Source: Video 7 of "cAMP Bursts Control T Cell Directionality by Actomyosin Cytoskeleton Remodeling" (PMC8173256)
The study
The authors use live imaging of CEM cells, a human T lymphoblastic line, on glass coated with the chemokine CXCL12 and the adhesion molecule VCAM-1, to ask which signals accompany changes of shape and direction.

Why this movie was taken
To record cAMP and stable actin together in one cell. The cell carries the FRET biosensor TEpacVV; its Turquoise/FRET ratio rises when cAMP rises and is shown in false colours (red is high in the paper's kymographs). It was also loaded with SiRActin, a dye given before chemokine stimulation and then rinsed out, so that it marks stable rather than newly polymerised actin. Three panels show one cell: left, transmitted light; middle, apparently SiRActin in green; right, apparently the cAMP ratio. The caption does not explain the panels or the blue in the middle one (Hoechst marks the nucleus in other movies of the paper). Wide-field, 37°C, one image every 10 s; clock 00:00 to 03:20 (min:s). Scale bar 10 µm.

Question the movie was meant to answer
How do cAMP level and stable actin distribution each vary over time and across the same cell, and how are they related?

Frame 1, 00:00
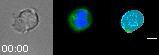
A CEM T cell sits on glass coated with CXCL12, which signals through CXCR4, and VCAM-1, which is gripped by the integrin VLA-4. In migrating T cells generally, new actin polymerisation pushes the front out while a contractile, actomyosin-rich cortex holds and retracts the rest. cAMP, made by adenylyl cyclases and destroyed by phosphodiesterases, acts through PKA and Epac on both adhesion and contractility. CXCR4 couples to Gi, which should lower cAMP, yet in CEM cells added CXCL12 raises it quickly, largely through a preceding calcium rise (PMC12457651). Local synthesis and breakdown could therefore create pockets of either sign. The movie asks whether such pockets appear, and whether they track the stable cortex.

At the start the cell is compact but already asymmetric: a thin, ragged margin spreads from one side of a rounded body, probably an early protrusion. SiRActin forms a rim around the probable nucleus, thicker toward that ragged side, where the nucleus leaves more cytoplasm; in wide-field, cell thickness could contribute to this difference. TEpacVV reports a fairly uniform, low-to-moderate ratio across the body, with one small patch of apparently higher cAMP at the periphery, near one end of the ragged side. The outermost pixels, where signal is weak, make that ratio less certain. One frame cannot show whether this patch predicts a front or a rear. By the scale bar the cell is about 20 µm across, well above the cells in most of the paper's other movies (about 11-13 µm by theirs), so distances read from this bar may be overestimates.

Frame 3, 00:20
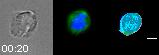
The cell is turning its asymmetry into movement: the thin, ragged margin advances a few micrometres in 20 s, and the rounded body starts to follow. This supports reading that margin as the front. The nucleus shifts and broadens toward it while its opposite end narrows, so it is probably being pulled or squeezed forward, although rotation could contribute.

The thinnest part of the protrusion carries little detectable SiRActin, as expected if it is built from filaments polymerised after the dye was rinsed out; its thinness would also weaken the signal. Stable actin stays mainly along the flank and the trailing side, and its rim thins where the nucleus has moved in.

The higher-cAMP patch persists at the body margin, near the base of the protrusion, in the same part of the cell though its strength fluctuates. Persistence makes a local balance of synthesis and breakdown more plausible than noise, but the sensor barely reports from the thin protrusion itself. Small ratio changes elsewhere look like flicker.

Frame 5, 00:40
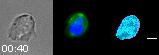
The cell is polarising along one axis: its body tapers into the advancing front while the opposite end stays smooth and rounded, and the ragged margin broadens along the leading side. TEpacVV now reports from farther toward that margin, suggesting that thicker cytoplasm is filling the base of the protrusion.

The nucleus takes a teardrop shape, its broad end forward and its narrow end toward the rear. Stable actin thickens behind and beside it, with a brighter spot at the rear tip. Myosin-driven cortical flow could gather old filaments there and squeeze the nucleus forward, but the nucleus vacating that space would also deepen the actin-containing cytoplasm in wide-field.

The higher-cAMP patch near the protrusion's base weakens by 00:30 and nearly disappears by 00:40, so it is less persistent than I suggested. Phosphodiesterase activity or reduced synthesis could explain the fall, as could a changing edge signal. No cAMP rise accompanies the stable actin at the rear, so the two do not yet track each other.

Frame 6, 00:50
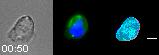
The cell is now bringing up its rear: the rounded trailing end advances about 2 µm in 10 s, while the sensor-filled front gains roughly half that. Cytoplasm fills out a blunt lobe at one side of the front, where TEpacVV now reports across ground that was too thin to read before. Rear contraction probably drives this, with myosin squeezing cytoplasm and nucleus forward as VLA-4 adhesions at the back let go, though neither myosin nor adhesion is labelled. The nucleus moves with the body and keeps its broad end forward.

Stable actin still caps the rear and runs along one flank, but the bright spot at the rear tip has spread into a more diffuse cap, so it was not a lasting accumulation. A faint SiRActin signal also reaches the front lobe, perhaps old filaments carried in with the cytoplasm.

cAMP stays low to moderate throughout. A slight rise at the front margin is within flicker, so the rear advances without a detectable cAMP change there.

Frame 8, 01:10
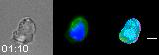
The cell raises cAMP locally in the blunt lobe at one side of its front. The TEpacVV ratio edges up there by 01:00 and clearly by 01:10, while the rest of the body stays low. The patch spans several micrometres, so it is hard to explain as edge noise, unlike the thin fringe on the opposite flank. The slight frontal rise I dismissed as flicker at 00:50 may have been its beginning.

The same lobe draws back about 3 µm sideways while the neighbouring front margin and the nucleus still advance, each by about 3 µm, and the body pinches in behind the lobe. The cell is probably shifting its leading edge and starting to turn. Local synthesis, or weaker breakdown, could let PKA or Epac alter adhesion or contractility there, but the rise could equally follow the retraction.

Stable actin is strongest at the rear and along the flank just behind the lobe, beside the narrow end of the nucleus. Only a thinner rim follows the opposite flank forward, and SiRActin is faint in the lobe itself. For now, high cAMP lies where SiRActin is weak, although the lobe's thinness could also dim the dye.

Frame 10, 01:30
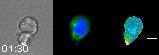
The cell abandons its broad front: the body rounds up, and what remains of the front is pinched off behind a groove and drawn into one narrow process. By 01:20 the margin has pulled in to a small remnant at one side and a thick, rounded lobe below the groove, bright in transmitted light where the front had been thin. In the next 10 s this lobe narrows and its far end reaches about 3 µm farther out. My reading of a simple turn at 01:10 now looks too neat: the nucleus backs away from the old front by about 4 µm and rounds up. The process may therefore be an exploratory protrusion, or a neck becoming a tail as polarity reverses.

cAMP stays raised on this side and becomes highest at the process tip by 01:30, so the rise outlasts the front's collapse. The tip is thin, but the signal grades back into thicker cytoplasm, which favours real local cAMP. A smaller patch on the opposite flank is too new to trust.

SiRActin begins to line the base of the process, probably old cortex gathering as the nucleus leaves, and a compact spot stands out beside the nucleus on one flank. It stays faint at the tip, so the two signals meet at the base but peak apart.

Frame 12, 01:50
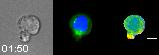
The cell is probably reversing polarity, turning the narrow process into a tail. The body and nucleus move away from it by about 2-4 µm while the process shortens into a blunt knob behind a tight neck. This favours the tail reading over the exploratory protrusion I considered at 01:30. No clear new protrusion leads the smooth opposite side, so the cell may still be between fronts.

Stable actin gathers strongly at the neck by 01:40 and brightens further by 01:50, while SiRActin stays faint in the knob. Cortical flow, driven by myosin, could bring old filaments there, although the departing nucleus also leaves more cytoplasm in view.

cAMP is now highest in the knob and still rising there. The opposite-flank patch I distrusted at 01:30 persists and strengthens, and by 01:50 the rise has spread through the body to the far margin, weakest over the nucleus. cAMP and stable actin now share the same pole, but cAMP still peaks farther out. High cAMP preceded the actin cluster here, which gives an order but not a cause.

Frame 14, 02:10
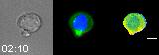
The cell is pulling in its tail while cAMP rises through the whole body. The knob shortens by about 5 µm, faster in the first 10 s, and the opposite margin advances roughly 2 µm and stays smooth. This strengthens the tail reading, although there is still no thin new front. The body also widens slightly, so part of the knob's contents has probably flowed back into it.

SiRActin now fills much of the shortened stub, rather than only its neck. Actomyosin contraction could be compacting old cortex there, though thickening of the stub would also brighten the dye.

The TEpacVV ratio peaks in the knob at about 02:00 and eases only slightly by 02:10, while it goes on climbing across the body, even over the nucleus, leaving a gradient toward the tail. The rise crossed a mid-scale level at the old front at about 01:30 and in the far half of the body 20-30 s later. Free diffusion would cross the cell faster, and so small a knob could hardly raise all of it, so wider synthesis or slower breakdown probably contributes. cAMP and stable actin now overlap at the tail, but only actin stays tightly confined there.

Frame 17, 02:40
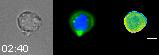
The cell keeps its tail as a small, actin-dense stub while its cAMP passes its maximum and begins to subside. The TEpacVV ratio loses its sharp peak at the tail by 02:20, just as the body as a whole reaches its highest level. The body stays near that level to 02:30 and is clearly lower by 02:40, with a shallow gradient highest along the tail-facing margin and one flank. Phosphodiesterases probably now outpace synthesis. The low-ratio rim growing on the opposite side could be a new low-cAMP pole, but a slight offset between sensor channels as the cell moves would also produce it.

SiRActin forms a bright cone against the nucleus, but the cone stops growing: its signal is greatest at about 02:20-02:30 and about a tenth weaker by 02:40. Stable actin therefore peaks within some 20 s of the cAMP in the tail and does not keep accumulating as cAMP falls. The stub still shows in transmitted light and SiRActin, but the sensor no longer reports from it by 02:40, probably because most of its cytoplasm has drained into the body.

Movement is slow: the opposite margin advances about 2 µm in 30 s, while the nucleus and the cone's tip barely move. The stub may still be anchored. One flank draws out into an angular, granular corner, but no clear thin protrusion leads, and the reversal remains incomplete.

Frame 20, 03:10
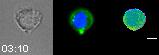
The cell moves off from its tail: the opposite side becomes the probable new front, and the tail is then drawn along. The body advances about 2.5 µm in 30 s, fairly steadily, whereas the tip of the stable-actin stub moves less than 1 µm until 03:00, then more than 1 µm in 10 s. That lag suggests adhesion at the tail gave way under contraction or pull from the front. By 03:10 transmitted light shows a broader, ragged margin whose corners reach beyond the sensor and SiRActin signals, as a thin protrusion of newly polymerised actin would.

TEpacVV reports a steady fall in cAMP across the body. The tail-facing margin holds its level from 02:50 to 03:00, then drops in the last 10 s but remains the highest part of the cell. Because the low ratio now extends well inside the front half, the low-cAMP pole is more believable than a channel-offset rim alone. Breakdown probably exceeds synthesis, latest and least near the tail.

Stable actin narrows to a small bead behind the nucleus and loses more than a third of its signal there. SiRActin elsewhere in the cell does not dim, so bleaching is an unlikely reason; the cluster is probably dispersing or being turned over. The two signals now share the rear and shrink together, with cAMP forming a broader gradient.

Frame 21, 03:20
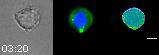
The cell now carries its rear along with its body: the body and nucleus advance about 1 µm in 10 s, and the stable-actin bead moves slightly farther, ending tight against the nucleus. The tail therefore no longer lags, consistent with its adhesions having let go. The new front is not yet settled, because one corner of the broad margin draws back about 2-3 µm while the other stays pointed. The rear is established better than the front.

TEpacVV reports a further fall across most of the body, including one flank, leaving a weaker, narrower crescent of higher cAMP at the tail-facing pole. Breakdown probably still exceeds synthesis. The stable-actin bead also shrinks again, though its centre stays bright.

Over the movie, cAMP rose and fell within about two minutes, locally and then cell-wide, while SiRActin gathered 20-30 s later at the same pole, stayed compact, and shrank to about half its greatest signal as cAMP fell. They share a rear and rise and fall in sequence but differ in extent; one cell cannot show whether either controls the other.

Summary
The T cell changes direction by turning part of its old front into a rear, while a pulse of cAMP and a build-up of stable actin follow each other at that pole. Until about 00:50 it advances behind a thin, ragged front, with SiRActin along the rear and flanks and the TEpacVV ratio mostly low. By 01:10 cAMP rises in a frontal lobe as that lobe retracts. The front then collapses into a narrow process (01:30), which behaves as a tail as the body rounds up and moves away (01:50). Stable actin begins to line its base at 01:30 and gathers strongly at its neck from 01:40, probably through myosin-driven cortical flow. cAMP peaks in the tail at about 02:00 and across the body at 02:10-02:20, then falls, probably as phosphodiesterases outpace synthesis. Stable actin forms a cone, greatest at about 02:20-02:30, that shrinks to a bead behind the nucleus (03:20). The tail lets go after 03:00, probably as adhesion yields. At the end, residual cAMP forms a crescent at the same rear, while the new front remains unsettled.

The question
The movie answers the descriptive part fairly clearly, but the relationship only partly. cAMP is nearly uniform and low at 00:50, rises locally from 01:00, spreads from the old front to the far half of the body in about 20-30 s, is highest cell-wide at 02:10-02:20, and shrinks to a rear crescent by 03:20, falling last at the tail. Stable actin moves from the old rear and flanks to the new tail. The two are separate at 01:10, adjacent at 01:30 and share one pole from 01:50. cAMP rises first and spreads wider; stable actin stays concentrated, but its tail cluster stops growing near the cAMP maximum and loses about half its signal as cAMP falls. They are therefore associated at the rear, with actin lagging by 20-30 s, without matching pixel by pixel. One unperturbed cell, with thin edges and wide-field blur, cannot establish causation.

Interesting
1. High cAMP appeared in a former front before it became the tail (01:10-01:50). It could help convert front to rear, or follow retraction. The paper's Movie 8 favours a causal role: after caged 8-Br-cAMP is released, the front lobe collapses into an actin-dense stub and the cell rounds, whereas the lit control in Movie 9 keeps its lobe. Each is one cell. Raising cAMP at one chosen edge, and blocking PKA or Epac during a natural pulse, would show whether the place of the rise sets the new rear.

2. The cell-wide cAMP rise accompanied tail withdrawal and rounding (01:30-02:20). Movie 6 shows repeated pulses of the same kind, each peaking some tens of seconds after the cell is most elongated, in a cell without SiRActin, so I am fairly sure the rise is physiological. Calcium is a good candidate source, because the cAMP rise that CXCL12 triggers in CEM cells is reduced when calcium is buffered (PMC12457651); contraction, adhesion loss or slower breakdown are others. Imaging calcium with cAMP would test it, and a cAMP-insensitive sensor should stay flat.

3. A small SiRActin spot, often double, sits beside the nucleus in every frame from 01:30 to 03:20, apart from the tail actin, and keeps to the same side of the nucleus. Stable actin was already brighter on that flank before. It could be centrosomal actin, a pool that PKA limits in CEM cells (PMC12457651), or dye in a vesicle; confidence is low. Centrosome and lysosome markers with confocal imaging would distinguish these, and show whether the centrosome reorients with polarity.

